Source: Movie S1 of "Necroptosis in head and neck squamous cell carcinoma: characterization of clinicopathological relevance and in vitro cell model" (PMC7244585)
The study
The authors examine forms of programmed cell death in human head and neck squamous cell carcinoma, in patient tissue and in cultured cell lines. In culture they compare vehicle (DMSO), TNF-α + Smac mimetic (TS), and TS plus the pan-caspase inhibitor zVAD-fmk (TSZ).

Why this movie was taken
It is the continuous imaging of the TS condition; a companion movie shows TSZ. Usual doses in the study are 30 ng/ml TNF-α and 1 µM Smac mimetic (AT-406, which blocks cIAP proteins), with Smac mimetic given before TNF-α. The line is not stated for the movie; it is probably SCC25 or FaDu. It is a single grey-scale, apparently label-free transmitted-light view, with no fluorescent markers. The printed clock runs from 0 h to 19 h, which works out at about 15 min per frame; how clock zero relates to drug addition is not stated. Scale bar 200 µm; field 0.50 × 0.37 mm.

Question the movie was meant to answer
How do the shape, size, surface, nuclei and contacts of the cells change, if at all, over time under TS treatment?

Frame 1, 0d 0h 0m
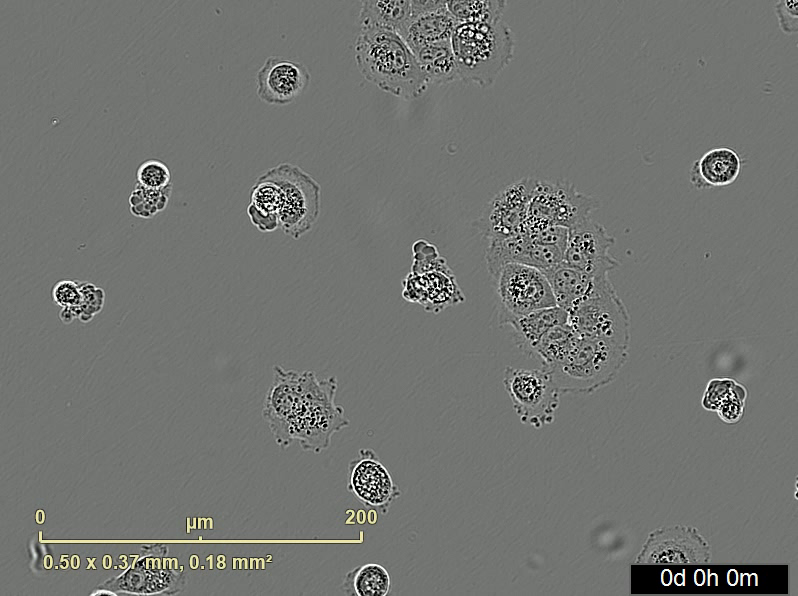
These squamous carcinoma cells are already in mixed states at clock zero: most of those in islands remain spread and joined, while several outside them look as if they are dying. The cells are epithelial, so adherens junctions and desmosomes normally hold them in sheets, while actin-rich lamellae grip the substrate at free edges. The central island still shows this, with tight cell borders, a broad thin margin, and intact nuclei with nucleoli visible in several cells. Many cells carry dense granules or droplets, and one in the upper island has large vacuoles; without labels, their identity is open.

TNF-α binding to TNFR1 normally favours survival, because cIAPs ubiquitinate RIPK1 and sustain NF-κB signalling. The Smac mimetic removes that brake, so RIPK1 can join FADD and caspase-8 and drive apoptosis. Caspases are not blocked here, so shrinkage, blebbing and fragmentation are the expected route, rather than the swelling and rupture of necroptosis.

Some isolated cells are compact clusters of rounded lobes, resembling apoptotic blebs or bodies. Others are rounded with a thin residual skirt, which could mean retraction, poor attachment or, for some, mitosis. Because drug timing is unknown, these may be early TS responses or background death.

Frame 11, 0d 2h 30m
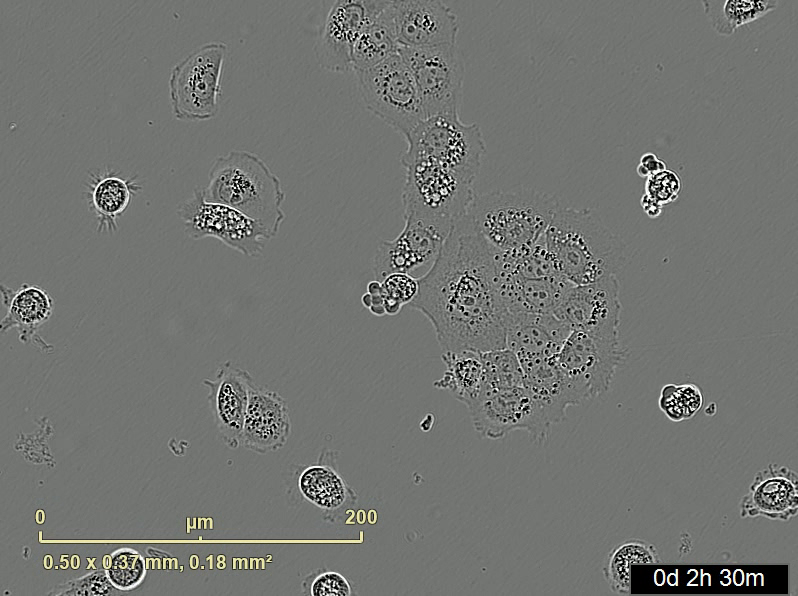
Survival and adhesion still dominate, while a few cells start to die. Island cells flatten and push out broad lamellae, probably through actin assembly and new substrate adhesions. The loose cell below the central island has joined it, and a chain led by vacuolated cells now links the upper island to it. Nuclei and nucleoli stay intact in many island cells, so TNFR1 signalling has not yet committed most of them to death.

The lone cell above right of the island elongates for over an hour, then rounds and throws out large blebs within about 30 min, and is now beaded. That speed fits apoptosis, probably caspase-activated ROCK1 driving actomyosin contraction, though caspase activity is not measured.

My reading of the lobed clusters as apoptotic was too broad, because two of them were pairs of cells. The cluster farther left resolves into two spread cells. The one left of the island resolves into two by 2 h: one spreads and joins the chain, while its partner becomes lobed again at 2 h 15 min. Some of that blebbing was therefore reversible. A joined pair lower left also turns about itself, the border between its cells swinging from frame to frame, which shows active motility with contact kept.

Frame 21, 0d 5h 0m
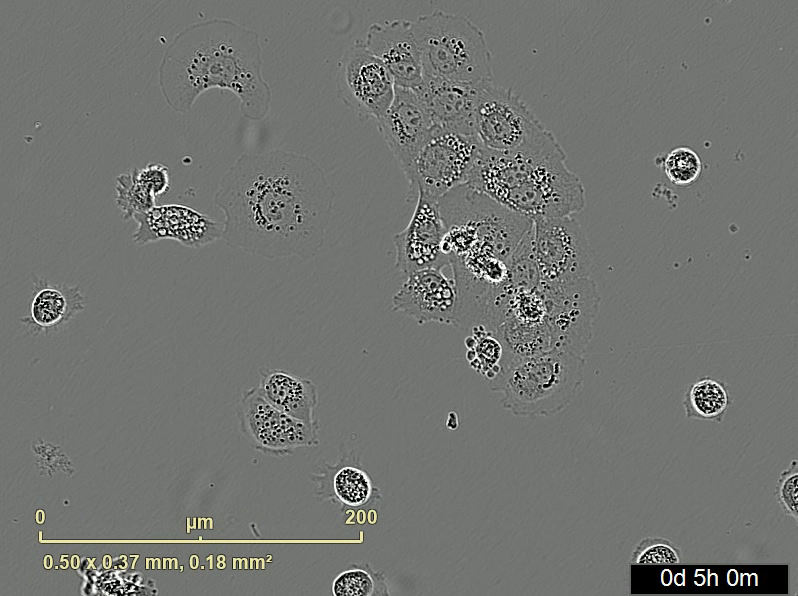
Death now reaches cells inside the sheet while their neighbours keep it joined. The two islands have merged into one elongated sheet. From about 3 h, a cell at its lower free edge throws out blebs, contracts within about 45 min and stays compact, and cells on the opposite lower edge follow at about 4 h; one is now beaded. This shrinkage fits caspase-driven apoptosis, with none of the obvious ballooning expected of necroptosis. Neighbours stay flat around the contracted bodies, resembling the extrusion of dying cells known from other epithelia, though an actomyosin ring cannot be seen here.

A first division is completed, but its daughters fare badly. The spiky cell at left rounds smoothly from about 2 h 45 min, stays single to 3 h 45 min and is two equal round daughters at 4 h. By 4 h 15 min both are ragged and blebbing beside the vacuolated cell, so they contract straight after cytokinesis instead of respreading; death soon after mitosis is likely but unproven.

Response remains uneven: two cells outside the sheet spread into broad, thin lamellae, and the lobed cell to its right loses its lobes and regains a thin skirt. The lone beaded cell is now one rounded body beside debris and has not respread.

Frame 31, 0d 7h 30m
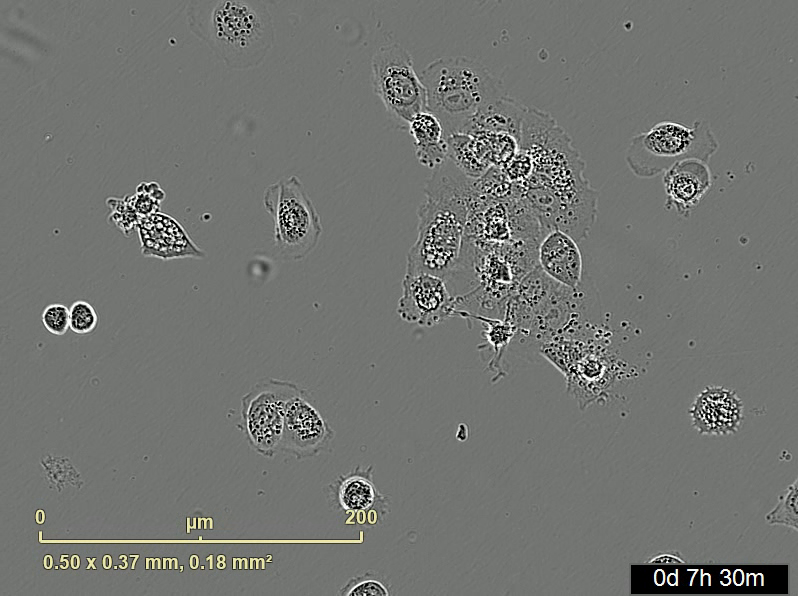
Proliferation and death run side by side, so TS has not stopped these cells from completing mitosis. A cell at the sheet's lower edge rounds up smoothly at about 5 h 45 min, is two daughters by 6 h 15 min, and both flatten back into the sheet within another 30–45 min. A cell in the upper sheet rounds at the same time and gives two smaller bodies, also by 6 h 15 min; a neighbour becomes a smooth sphere at 6 h 45 min and probably divides too. The isolated rounded cell at far left is two bodies at 7 h 30 min, so its earlier skirt did not mean death.

Most dying cells stay compact and disperse. A contracted body lies outside the sheet's right margin by 5 h 15 min, probably expelled, and scatters small vesicles that fit apoptotic fragmentation. The beaded lower-edge cell shrinks to a core, then shows long radial spikes by 6 h 45 min.

The lone beaded cell at right takes a different turn. From 7 h 15 min a clear, smooth dome swells from one side and reaches about 20 µm across by 7 h 30 min, as a migrating cell touches it. Such a balloon means fluid entry under a failing membrane. Coming hours after blebbing, it fits secondary necrosis, which caspase-3 can drive by cleaving DFNA5/gasdermin E (PMC5216131); necroptosis is not excluded. The other rounded cell at right instead flattens at about 7 h, so it was alive.

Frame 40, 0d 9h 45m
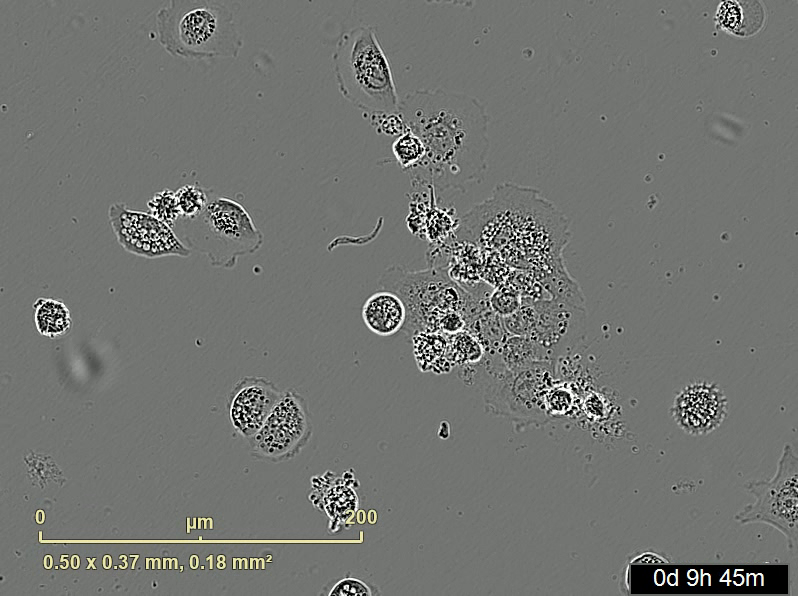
Cell loss is now breaking up the sheet, as contraction spreads through neighbours over minutes rather than hours. The two upper cells pull away by about 8 h 15 min. A cell at the left margin blebs by 8 h 30 min, and cells along the upper edge collapse into lobed bodies by 9 h. A second compact body forms beside the first at the lower right. The remaining cells stay flat and joined, so the sheet shrinks but holds. This pattern fits caspase-driven contraction and loosening of junctions and adhesions. Within the sheet's right side, a smooth lens-shaped cell gives two joined profiles at about 8 h, probably another division.

Not all death is compact. The balloon on the lone cell at right grows to about 28 µm by 8 h and then stays intact beside the condensed granular body; a similar ballooned cell drifts past at 8 h 30 min to 9 h. Their membranes have swollen without visibly bursting, as in secondary necrosis or necroptosis.

Rounding still has several outcomes. The isolated cell left of the sheet rounds by 8 h and respreads by 9 h 45 min without a visible division, while the skirted cell below becomes grossly lobed by 8 h 30 min and stays so. A smooth round cell at the sheet's left edge may be entering mitosis. The far-left daughters bleb and end as one compact body, so their division may have failed, or one daughter may have been lost.

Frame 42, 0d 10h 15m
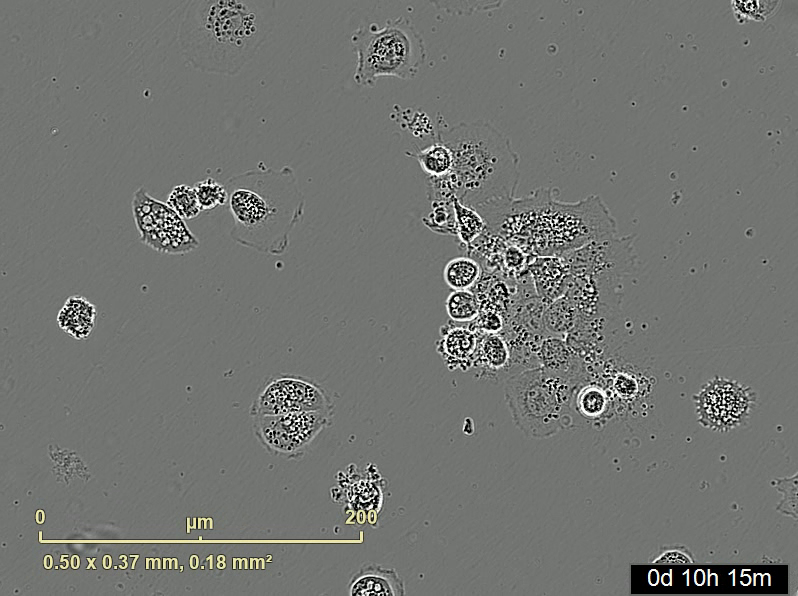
Mitosis is still running to completion beside dying cells. The smooth round cell at the sheet's left edge was indeed in mitosis: it stays single until 10 h and is two smaller, smooth round daughters by 10 h 15 min. So anaphase and cytokinesis took less than one 15-min interval, and TS has not blocked them here, although the daughters have yet to reattach.

Contraction in the sheet is not uniformly terminal. One of the lobed bodies at the upper edge loses its lobes and becomes a smooth teardrop with a pointed end, probably regaining adhesion, so I was too quick to read all that collapse as caspase-driven. The blebbing cells at the left margin stay compact, while a contracted body at the lower right smooths into a round one, with no clear rupture or ballooning.

Surviving cells keep remodelling actin. The uppermost cell contracts, then respreads away from the sheet, and the cell beside the small left cluster extends a broad lamella away from its neighbours.

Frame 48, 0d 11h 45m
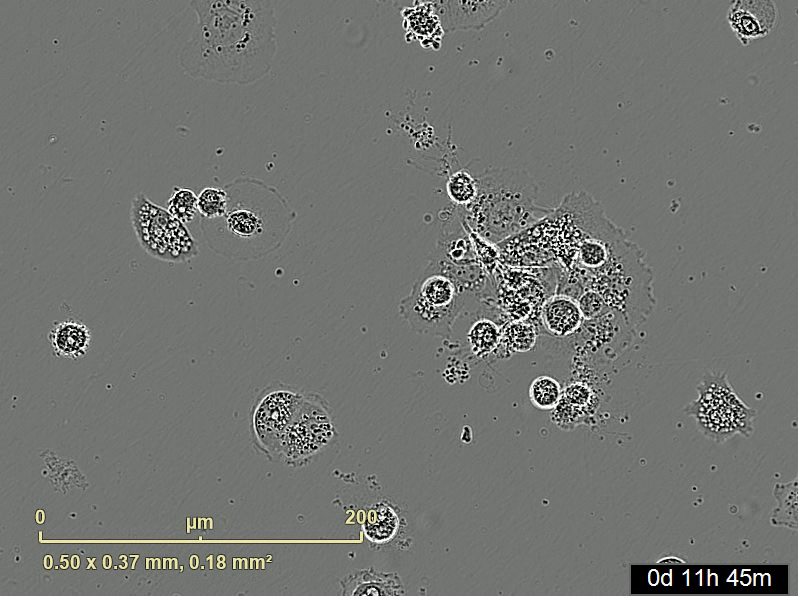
The sheet is now pulling in around a growing number of contracted cells, while survivors keep their motility. Two cells in its upper interior contract and bleb by 10 h 45 min, leaving a compact body at its right side, yet the flat cell alongside extends a broad lamella. The uppermost cell migrates as an elongated cell until 11 h 15 min, then erupts in large blebs by 11 h 30 min. This abrupt switch fits apoptotic actomyosin contraction, with no ballooning.

A flat cell at the lower edge rounds smoothly between 10 h 45 min and 11 h 15 min and stays undivided, so it is probably in mitosis. At the left margin, where the two daughters were, one cell has spread beneath a rounded body; I cannot tell whether that body is the other daughter.

The teardrop cell stretches into a pointed, bright-edged spindle and keeps that shape, with a cluster of small clear vesicles at its side. It is therefore anchored and under tension, though not clearly respreading. The contracted body above it rounds smoothly and trails fine fibres, probably retraction fibres left where it was attached. The joined pair left of the sheet keeps rotating, as it has from early on, so motility and contact remain intact.

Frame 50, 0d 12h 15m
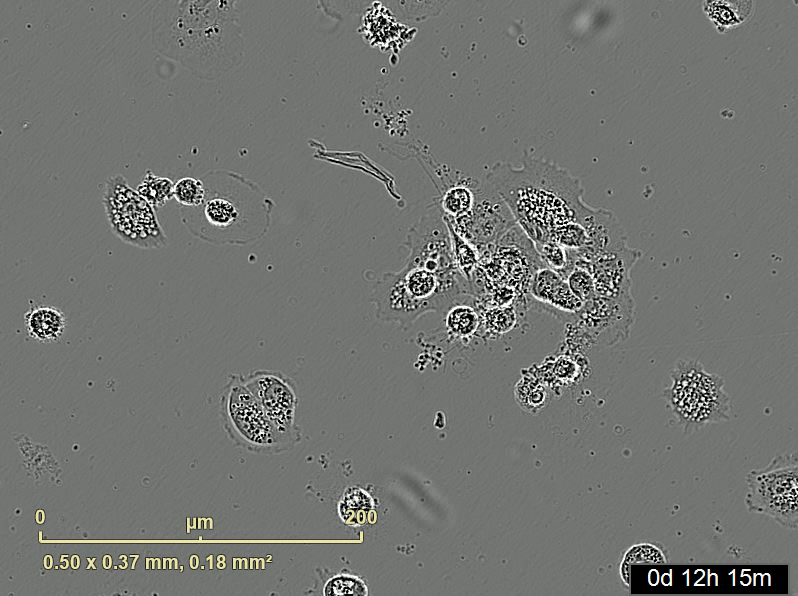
Another division completes inside the sheet, so mitosis and rapid re-adhesion still work around the dying cells. The large round cell near the lower edge was in mitosis, as suspected: it is single at 11 h 45 min and gives two smaller round daughters by 12 h. By 12 h 15 min they have flattened into an elongated profile against the neighbouring rounded body, with fine fibres at its outer edge; the border between the daughters is no longer clear.

The granular upper-right cell pulls back its stretched inner side within 15 min and pushes a broad lamella outward. This looks like migration, with rear contraction balanced by actin assembly at the front, rather than death. The left-margin cell also spreads outward, and the isolated pair keeps rotating.

At the lower right, the smooth round body loses its sharp bright rim and becomes granular within a pale envelope. This could be late membrane failure after apoptosis (secondary necrosis) or partial respreading; without a permeability dye I cannot separate them.

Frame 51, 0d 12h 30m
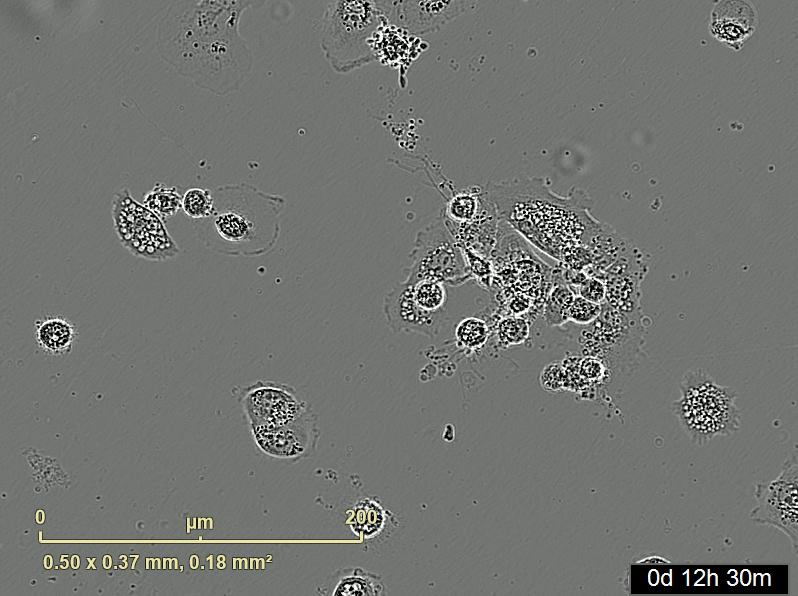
The sheet's left side opens as flat cells withdraw from the contracted bodies along its lower edge. Within 15 min, the thin cytoplasm spanning that region pulls back to a taut, curved edge, exposing bare substrate while the two lower rounded bodies stay nearly in place. Local actomyosin contraction and loss of adhesion probably drive this, though ordinary migration would look similar. Two flat, granular areas are now distinct beside the rounded body at the left margin, so my description of one cell beneath it was probably too simple; the upper one retains a visible nucleus.

The newly divided daughters become distinguishable again: borders separate three profiles, and one extends a thin margin, consistent with continued re-adhesion. The isolated pair keeps rotating without separating.

At the lower right, the bodies draw together toward the sheet, leaving a debris trail. The pale, granular one stays without its sharp bright rim and its envelope narrows to a thin margin; the bright-rimmed body beside it is its neighbour. It neither bursts nor spreads, so late membrane failure and weak reattachment both remain possible, and its viability is unknown.

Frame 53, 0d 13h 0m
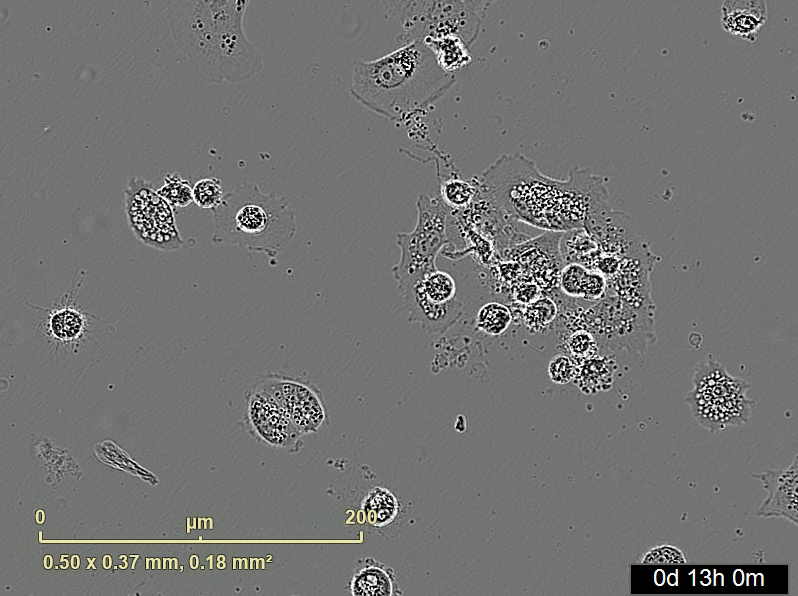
Migration and contraction now run side by side in touching cells. The flat cell above the sheet, its nucleus and nucleoli intact, advances tens of micrometres in 30 min to the debris outside the sheet, probably by leading-edge actin assembly. The beaded body against it contracts into a smaller one, without ballooning. The granular upper-right cell keeps extending its outer lamella, while the left-hand flat cells narrow, tethered to the sheet by a thin strand.

The far-left rounded cell puts out long radial spikes within 15 min. They reach beyond its previous margin, favouring active protrusion over retraction fibres; apoptotic cells elsewhere make such spikes, but so do respreading cells.

Two of the three profiles around the recent division draw into one smooth, two-lobed body. They may be tightly pressed daughters or a regressing cytokinesis, so my reading of continued re-adhesion weakens. The isolated pair still rotates, and the lower-right cluster resolves into three compact bodies, one blebbed.

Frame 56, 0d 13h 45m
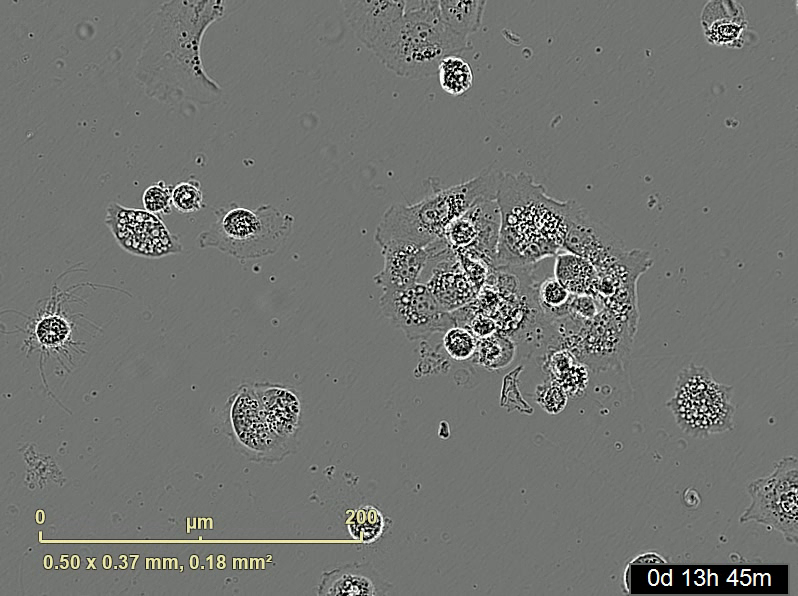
Migration and re-adhesion now repair the sheet faster than death opens it. The flat cell above it crawls roughly 95 µm in 45 min, about 2 µm per minute, its nucleus intact, and by 13 h 45 min has joined the upper left margin around a contracted body. Leading-edge actin assembly probably drives this. The beaded body it left behind rounds smoothly without ballooning.

At the left margin, the rounded body loses its bright rim by 13 h 15 min and is a flat, granular cell by 13 h 30 min, so it was a viable, weakly attached cell. These spreading cells reclose the side I described as withdrawing. A central gap, crossed by a taut strand at 13 h 30 min, is mostly bridged by thin cytoplasm at 13 h 45 min.

The two-lobed body appears to resolve into one rounded cell beside a flatter one, favouring pressed daughters over regressing cytokinesis. The far-left cell's spikes lengthen into thin, curved filaments of about 50 µm, which supports active protrusion, but its body stays compact, so its fate remains open. The isolated pair still rotates.

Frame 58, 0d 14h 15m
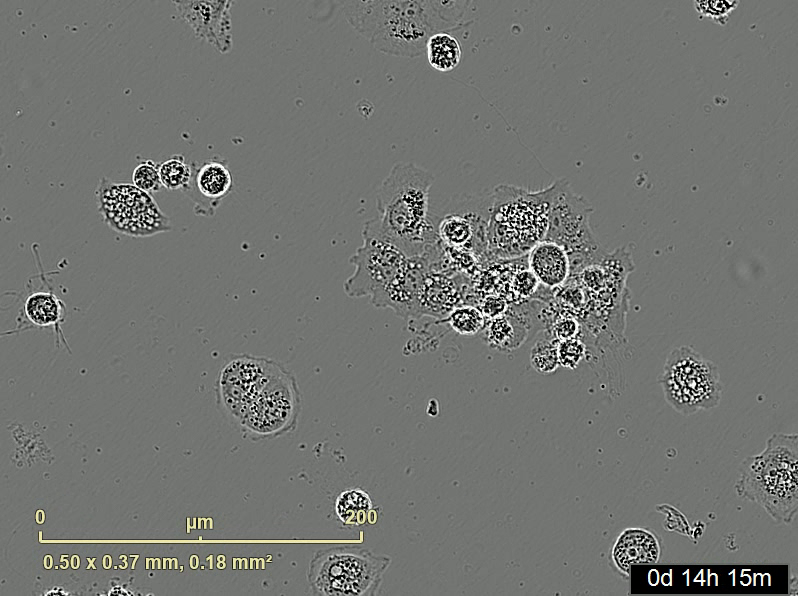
Another cell in the sheet has probably entered mitosis. The flat, angular cell below the granular upper-right cell rounds into a smooth, bright-rimmed sphere within 15 min and stays single, without blebs. Cortical actomyosin tension and disassembly of substrate adhesions would drive this, but division is not yet visible. The skirted cell left of the sheet rounds equally fast, losing most of its lamella beside the two compact bodies; its denser, granular body leaves mitosis or death-related contraction open.

My claim that migration was repairing the sheet was too strong. The upper-left flat cell, its nucleus visible, pushes a lamella outward and leaves bare substrate between itself and the contracted body, though a small gap further inside closes. The sheet's lower-right margin pulls in, leaving fine retraction fibres.

The far-left cell keeps a compact body while most of its spikes disappear between 14 h and 14 h 15 min, so this protrusion has not led to respreading. The isolated pair keeps rotating, but flattens into a wider thin margin, strengthening its adhesion.

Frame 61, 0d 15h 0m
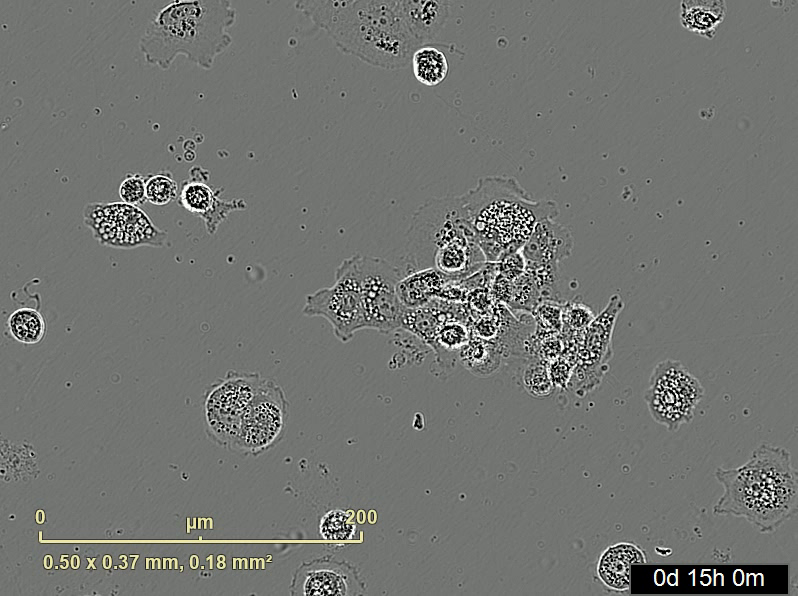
Cell division again runs to completion in the sheet, while tension between its cells pulls the surrounding tissue into separate groups. The sphere below the granular upper-right cell was in mitosis, as suspected: it becomes two round daughters by 14 h 30 min. Over the next 30 min their full bright rims fade; one settles among its neighbours, while the other stays raised, with one bright edge. TS therefore still permits cytokinesis at this late stage, although re-adhesion is incomplete.

The upper-left flat cell reverses its spreading. Its outer edge becomes taut by 14 h 30 min, and the cell then draws down into a narrow, bright-edged body, without blebbing, so contraction or migration fits better than established apoptosis. A granular cell beside the nearby contracted body spreads a thin lamella there instead. At the right, a gap opens as the marginal cell narrows into a spindle; straight strands across the centre suggest actomyosin tension on surviving contacts.

The skirted cell to the left remains undivided and develops a ragged skirt, weakening the mitosis reading without proving death.

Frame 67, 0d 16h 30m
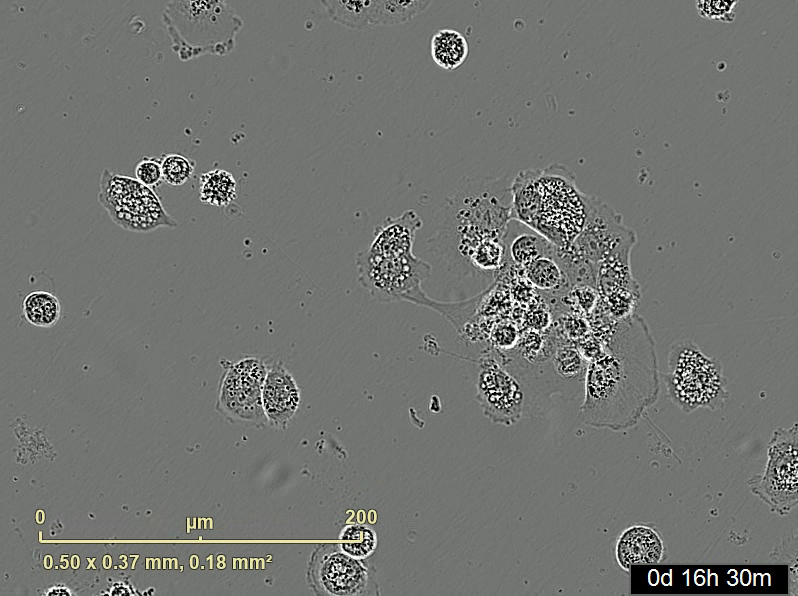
Reattachment and traction now reshape the sheet more than new death does. At its lower right, one of the contracted cells puts out a thin tapering process by 15 h 30 min, appears to flatten between 16 h and 16 h 15 min, and by 16 h 30 min has a smooth, fan-shaped lamella about 70 µm long. Such fast spreading needs actin assembly and new adhesions, so that rounding was probably reversible. The right-hand gap also closes, so the break I described there was temporary.

The left-hand flat cells pull away by 15 h 45 min, regain a thin bridge by 16 h, and are then held by a taut, curved edge, which fits actomyosin tension. A granular lower-edge cell draws away too. In the upper interior, the raised daughter from the 14 h 30 min division and the cell beside it become two smooth, separate profiles at 16 h 15 min. No mitotic sphere precedes them, so the earlier daughters coming apart fits better than a new division.

The ragged-skirted cell to the left loses its skirt and becomes a spiky, undivided sphere, further weakening mitosis. The isolated pair narrows its margin but stays in contact.

